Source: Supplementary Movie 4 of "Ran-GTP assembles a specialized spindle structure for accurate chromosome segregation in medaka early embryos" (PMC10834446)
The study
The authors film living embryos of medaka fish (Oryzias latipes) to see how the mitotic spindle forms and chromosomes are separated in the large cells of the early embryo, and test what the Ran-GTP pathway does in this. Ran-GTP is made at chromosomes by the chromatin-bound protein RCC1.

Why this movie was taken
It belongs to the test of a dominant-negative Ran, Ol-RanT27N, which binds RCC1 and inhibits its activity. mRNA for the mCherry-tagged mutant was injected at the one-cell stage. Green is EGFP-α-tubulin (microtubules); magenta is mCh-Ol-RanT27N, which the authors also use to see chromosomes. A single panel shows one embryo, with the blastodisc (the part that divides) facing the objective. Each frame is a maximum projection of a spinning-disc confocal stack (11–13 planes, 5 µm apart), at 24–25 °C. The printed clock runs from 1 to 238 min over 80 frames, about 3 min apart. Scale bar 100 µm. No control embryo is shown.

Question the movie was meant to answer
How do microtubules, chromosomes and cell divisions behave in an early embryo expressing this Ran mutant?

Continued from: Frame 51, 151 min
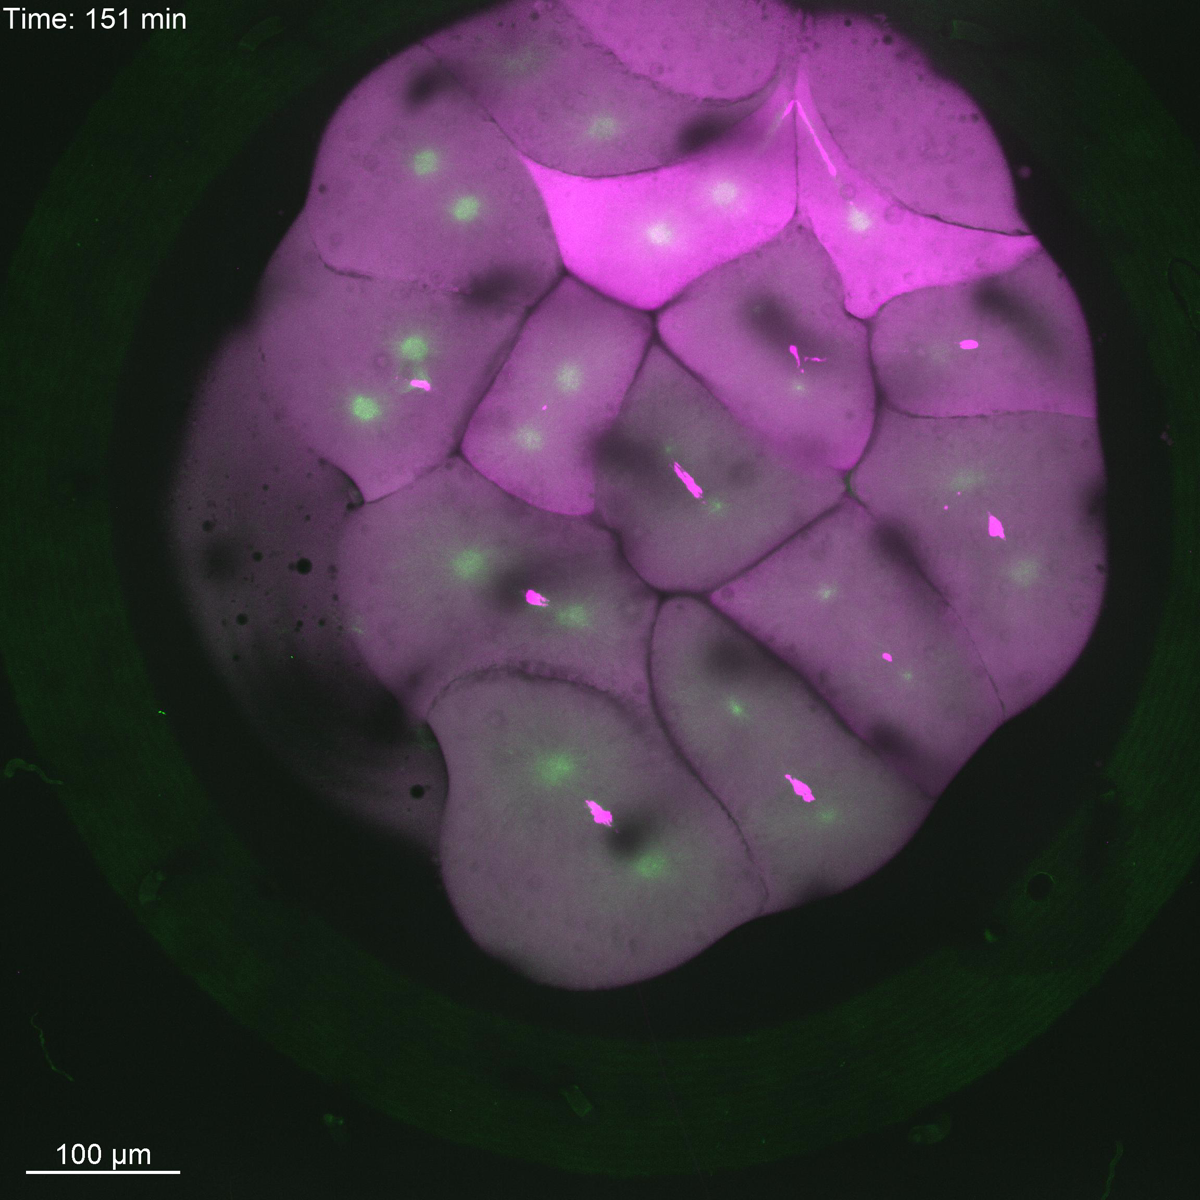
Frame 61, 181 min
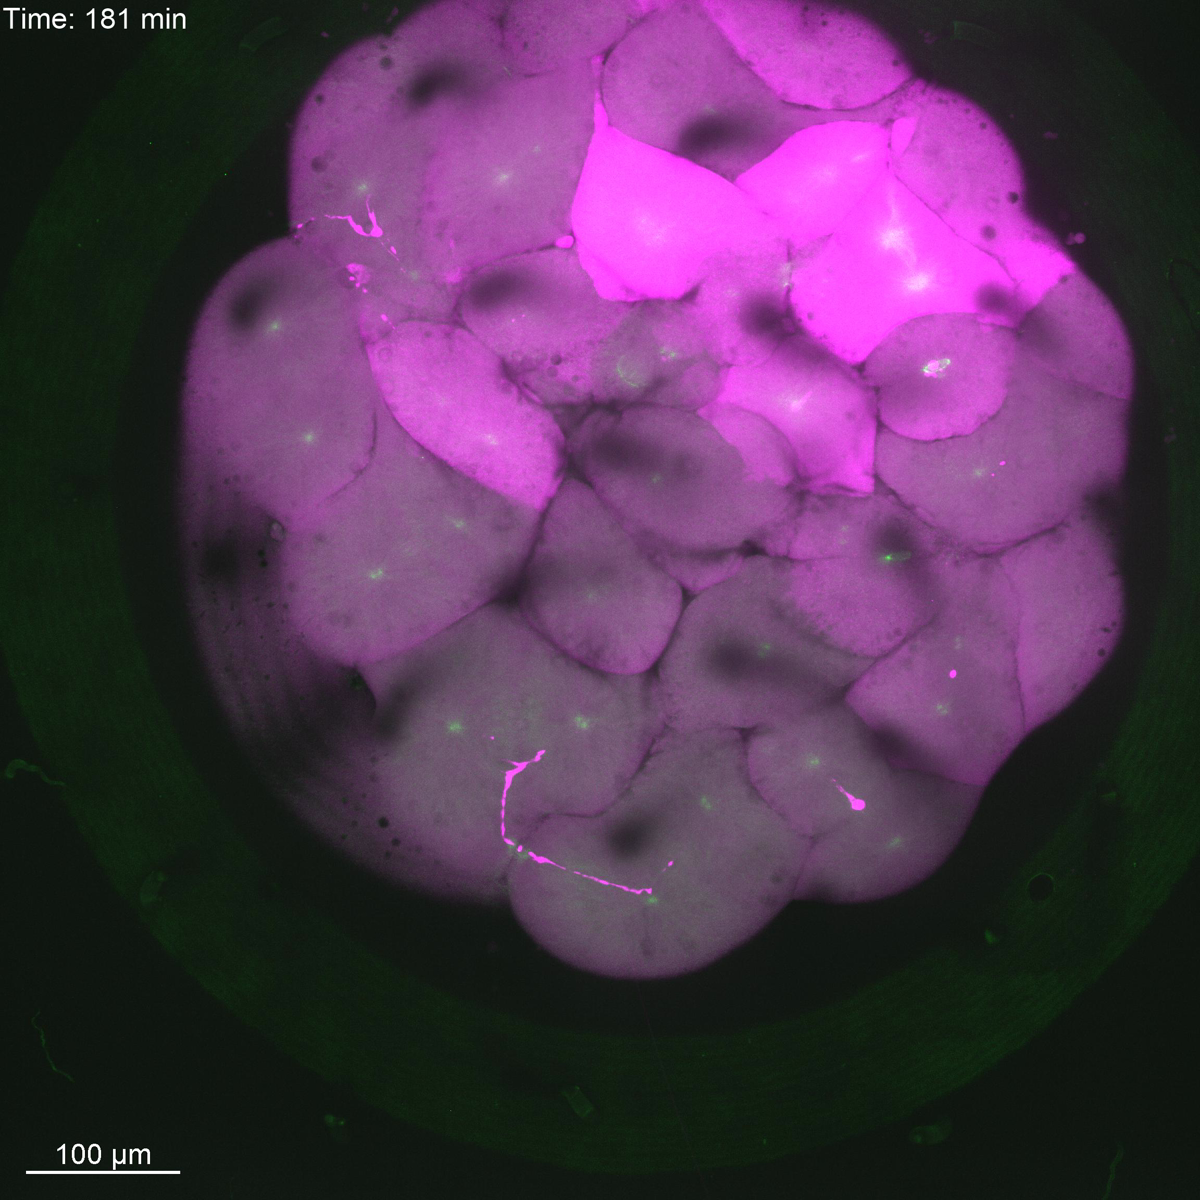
The embryo keeps dividing its cytoplasm and centrosomes while chromosome inheritance breaks down: the two processes are now uncoupled. Around 157-160 min most cells leave mitosis and cleave, the mutant-rich ones included. The lowest blastomere stretches its chromatin into a bridge, and the furrow closes around it without severing it. The bridge still joins the daughters through the next round of asters at 172-175 min, and by 181 min it is a beaded thread about 165 µm long, probably drawn out by poles and moving cells. Its neighbour fails differently: one daughter keeps the visible chromatin mass, leaving its sister with none evident.

Many cells nevertheless build paired asters without visible chromatin, so centrosome duplication and separation seem not to require local chromosomes, although deep chromatin could be missed as cells overlap. One chromatin mass is closely wrapped in tubulin at 181 min, so microtubules near chromosomes are not abolished everywhere. Asters have shrunk and some cells show new boundaries, consistent with another mitotic exit.

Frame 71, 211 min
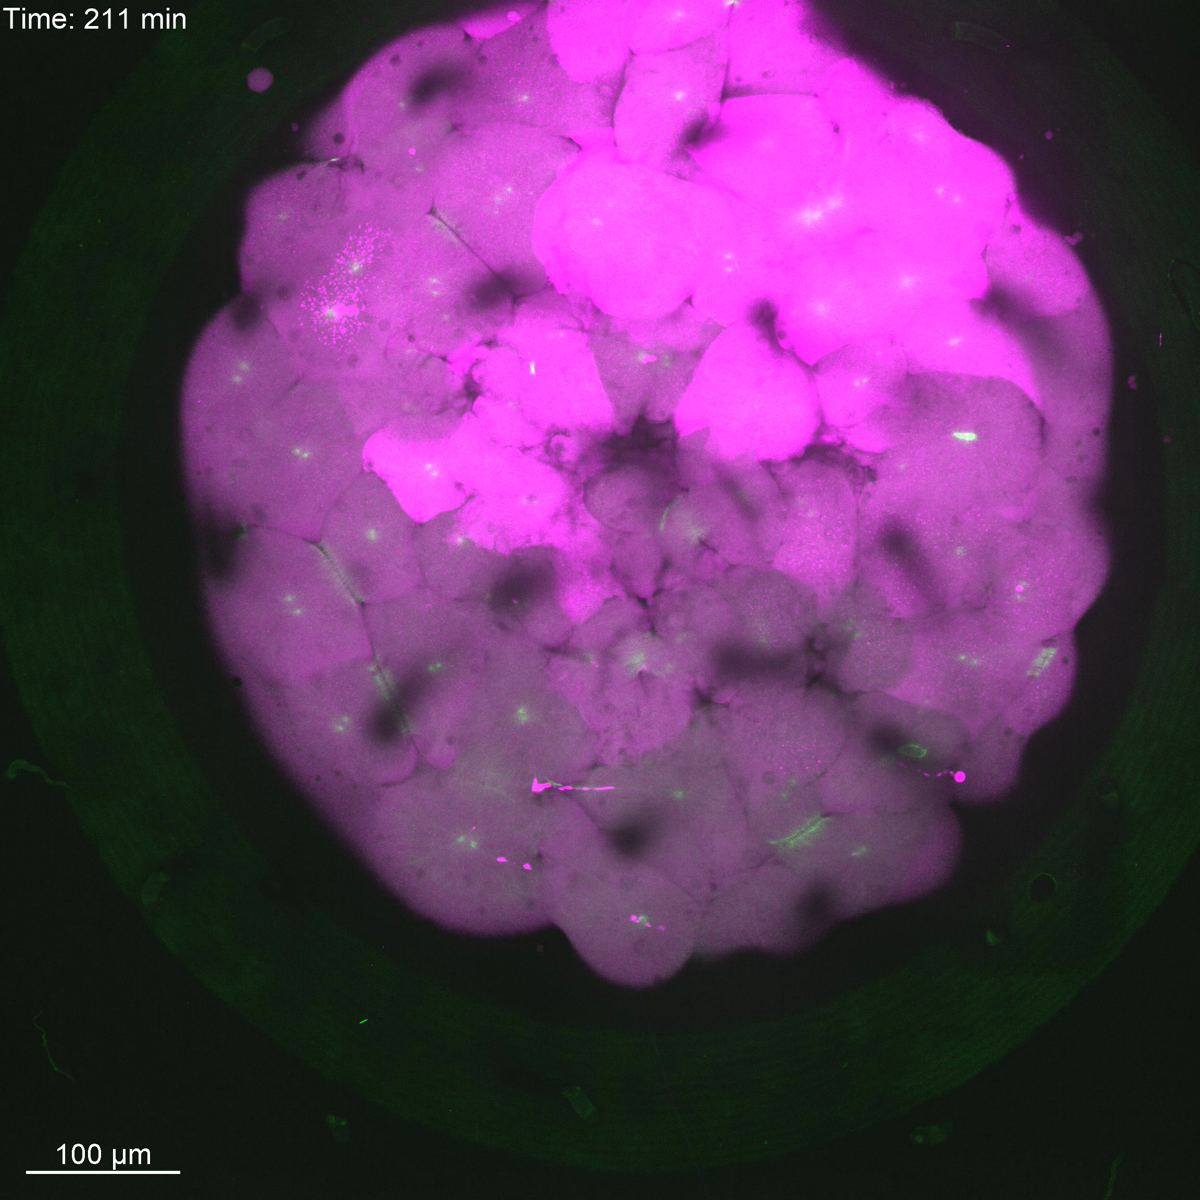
The embryo completes another cycle, with large asters returning to most cells around 202 min, about 27 min after the last set, although few cells contain visible chromatin; in the study's RCC1-mCherry embryo nearly every cell still holds one compact nucleus at 198 min. The asters fade by 211 min to close tubulin pairs, presumably duplicated centrosomes, as new boundaries partition the cytoplasm. Tubulin bundles line several new contacts, including some without visible chromatin, suggesting that opposing asters can position furrows without a chromosomal signal; unseen deep chromatin remains possible, and in the most mutant-rich cells the cytoplasm is too bright to read chromatin at all.

The long bridge breaks up: by 187 min one stretch crosses a new tubulin-lined furrow, while separate fragments lie below. At 211 min a strand of about 50 µm and scattered pieces remain, so inheritance is now largely haphazard. In one cell that held ragged chromatin, mutant-positive puncta gather around two asters from 196 min; they may be fragmented chromatin or mutant-protein aggregates collected by microtubule motors.

Several mutant-rich inner cells become lobed near mitotic exit (187 and 205 min), and one rounds out in between, at about 202 min. This probably reflects uneven cortical contraction or abortive cleavage. By 211 min the centre is ragged and gapped, whereas the inner cells of the RCC1-mCherry embryo are still smooth and closely packed at 198 min.

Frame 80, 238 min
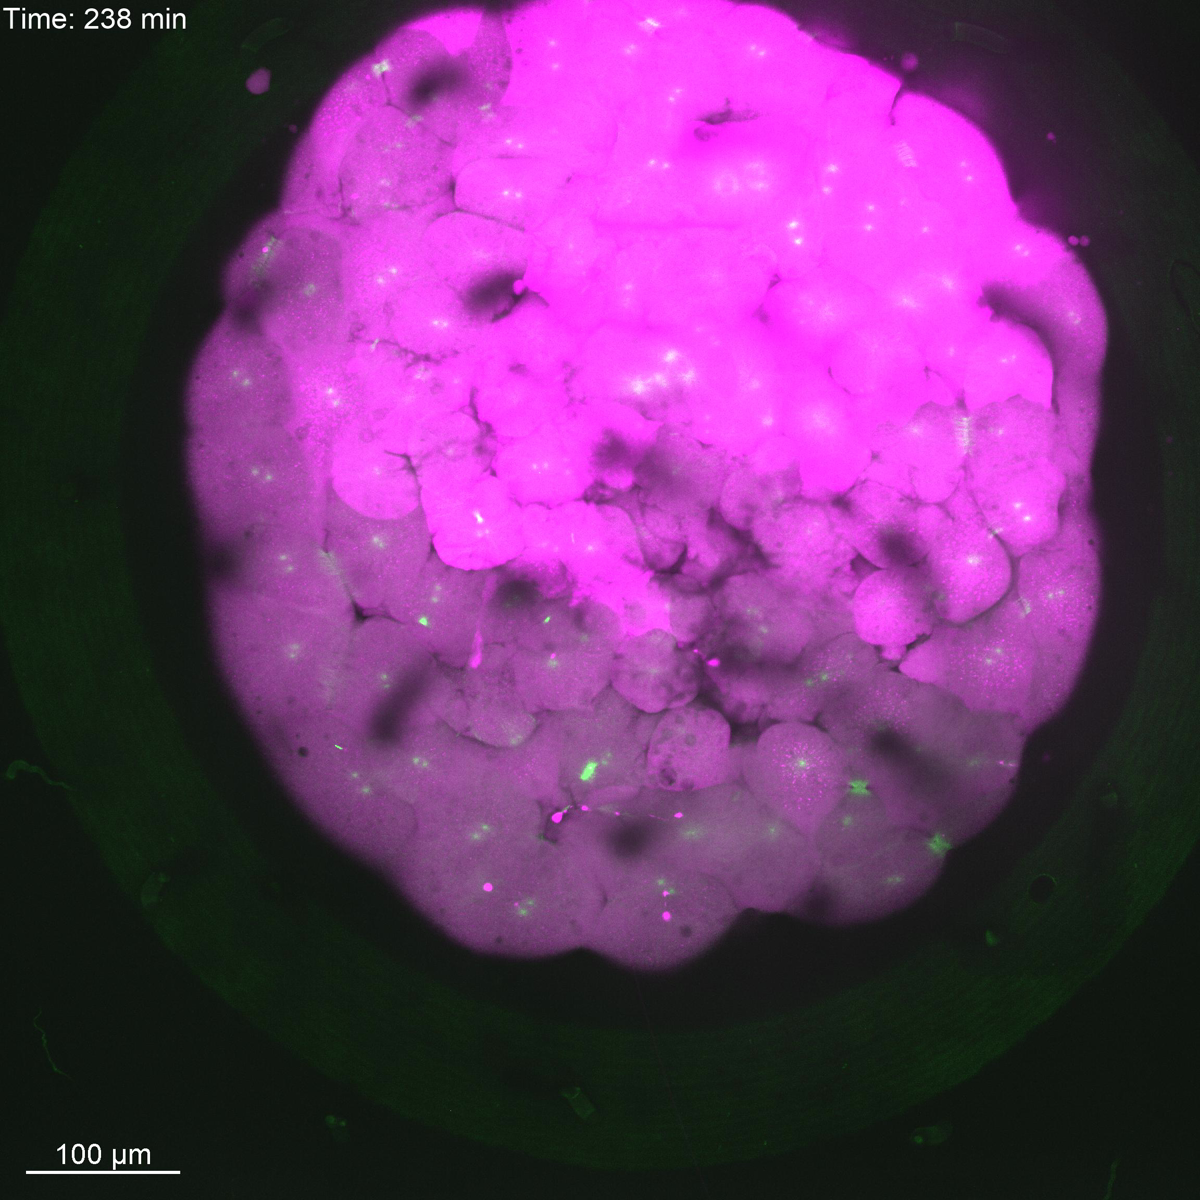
The embryo runs yet another cycle with little visible chromatin: foci separate from 217 min, asters are large by 229 min, about 27 min after the last set, and cells have cleaved again by 238 min. One large blastomere near the margin shows this best. Its two asters grow apart without any distinct chromosome mass, it divides by 235 min, and tubulin bundles line the new contact at 238 min. This strengthens the case that paired asters can position a furrow alone, though deep or faint chromatin could be missed.

The remaining chromatin is mostly round clumps and a beaded strand now about 80 µm long, probably pulled out further by division and cell movement; the lowest cell's chromatin clusters near its asters, then ends as separate blobs.

Many inner cells are round and ragged with gaps between them. Rounding and gaps are not in themselves a sign of lost cohesion, because inner cells of an embryo without the mutant look similar about half an hour later (Supplementary Movie 2, 267-273 min), but here they come earlier and with almost no nuclei. One mutant-rich area holds about four close foci, possibly a cell that failed cleavage, or overlapping cells. The centrosome and cytoplasmic cycles thus outlast faithful genome inheritance, with Ran inhibition the probable cause.

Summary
A medaka blastodisc divides by coupling a centrosome cycle, a chromosome cycle and cleavage, all run on maternal proteins. In this embryo the chromosome cycle fails while the other two continue. Tubulin is diffuse at 1 min; by 31 min two poles flank probable anaphase chromosomes, with mutant signal barely detectable. At 55-61 min, with RanT27N present but still low, spindles look complete and chromosomes separate. At 91 min tubulin beside the chromosomes starts to thin, and at 118-121 min large asters flank compact chromosomes with little between them in most cells, suggesting that centrosomes supply poles while chromosomal microtubule assembly is weak. Fragments and a thread first appear at 94-100 min; bridges are widespread by 127-130 min. By 181 min chromatin forms a strand of about 165 µm, and many cells with paired foci show none. Asters nevertheless rebuild every 27-33 min, and cleavage continues to a many-celled embryo with scattered chromatin clumps at 238 min.

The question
The movie answers the descriptive question fairly clearly, but only partly addresses Ran's role. Microtubules still form separating paired asters, but tubulin beside the chromosomes drops from 70-110% of pole brightness in the second mitosis (55-58 min) to under 40% in most cells by the fourth. The study's embryo carrying RCC1-mCherry instead (Supplementary Movie 1) stays mostly at 60-100% or more, segregates cleanly, keeps a nucleus in nearly every cell to 198 min, and cycles at the same 27-30 min pace. Here chromosomes align, then segregate with bridges, fragments and unequal inheritance (127-151 and 181 min), yet cell division persists, including where chromatin is not visible (202-238 min). This fits Ran-GTP supporting spindle assembly and segregation more than aster formation or cleavage. Degrading RCC1 also gives chromatin bridges across furrows (Supplementary Movie 5), which supports the RCC1-Ran pathway as the cause. That comparison is embryo to embryo, not a matched control; without a rescue or a measure of RCC1 activity, overexpression and defective nuclear import remain alternatives, and bright cytoplasmic mutant hides chromatin in the richest cells.

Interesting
Paired asters may position furrows without chromosomes: a marginal blastomere with no distinct chromatin cleaves by 235 min, and tubulin bundles line its new contact. Moderately confident, because deep chromatin could be missed. Test with a histone marker, deeper imaging and markers of the chromosomal passenger complex and centralspindlin.

Chromatin bridges survive cleavage and later cycles: one strand spans the mutant-rich pair from 130 to 151 min, another reaches about 165 µm at 181 min. That persistence is quite certain; its origin is not. DNA may be under-replicated after poor nuclear import, entangled, or dragged by misattached kinetochores. Test with nucleotide incorporation, an import reporter, and kinetochore and topoisomerase II imaging.

Mutant levels differ strongly between blastomeres, probably from uneven mRNA inheritance. At 121 min a mutant-rich cell has shorter pole spacing yet more spindle tubulin than its neighbours, so dose alone may not set the phenotype. Low confidence, from one cell. Test by quantifying mutant level, spindle tubulin and segregation error per cell across embryos, alongside RanT27N unable to bind RCC1.

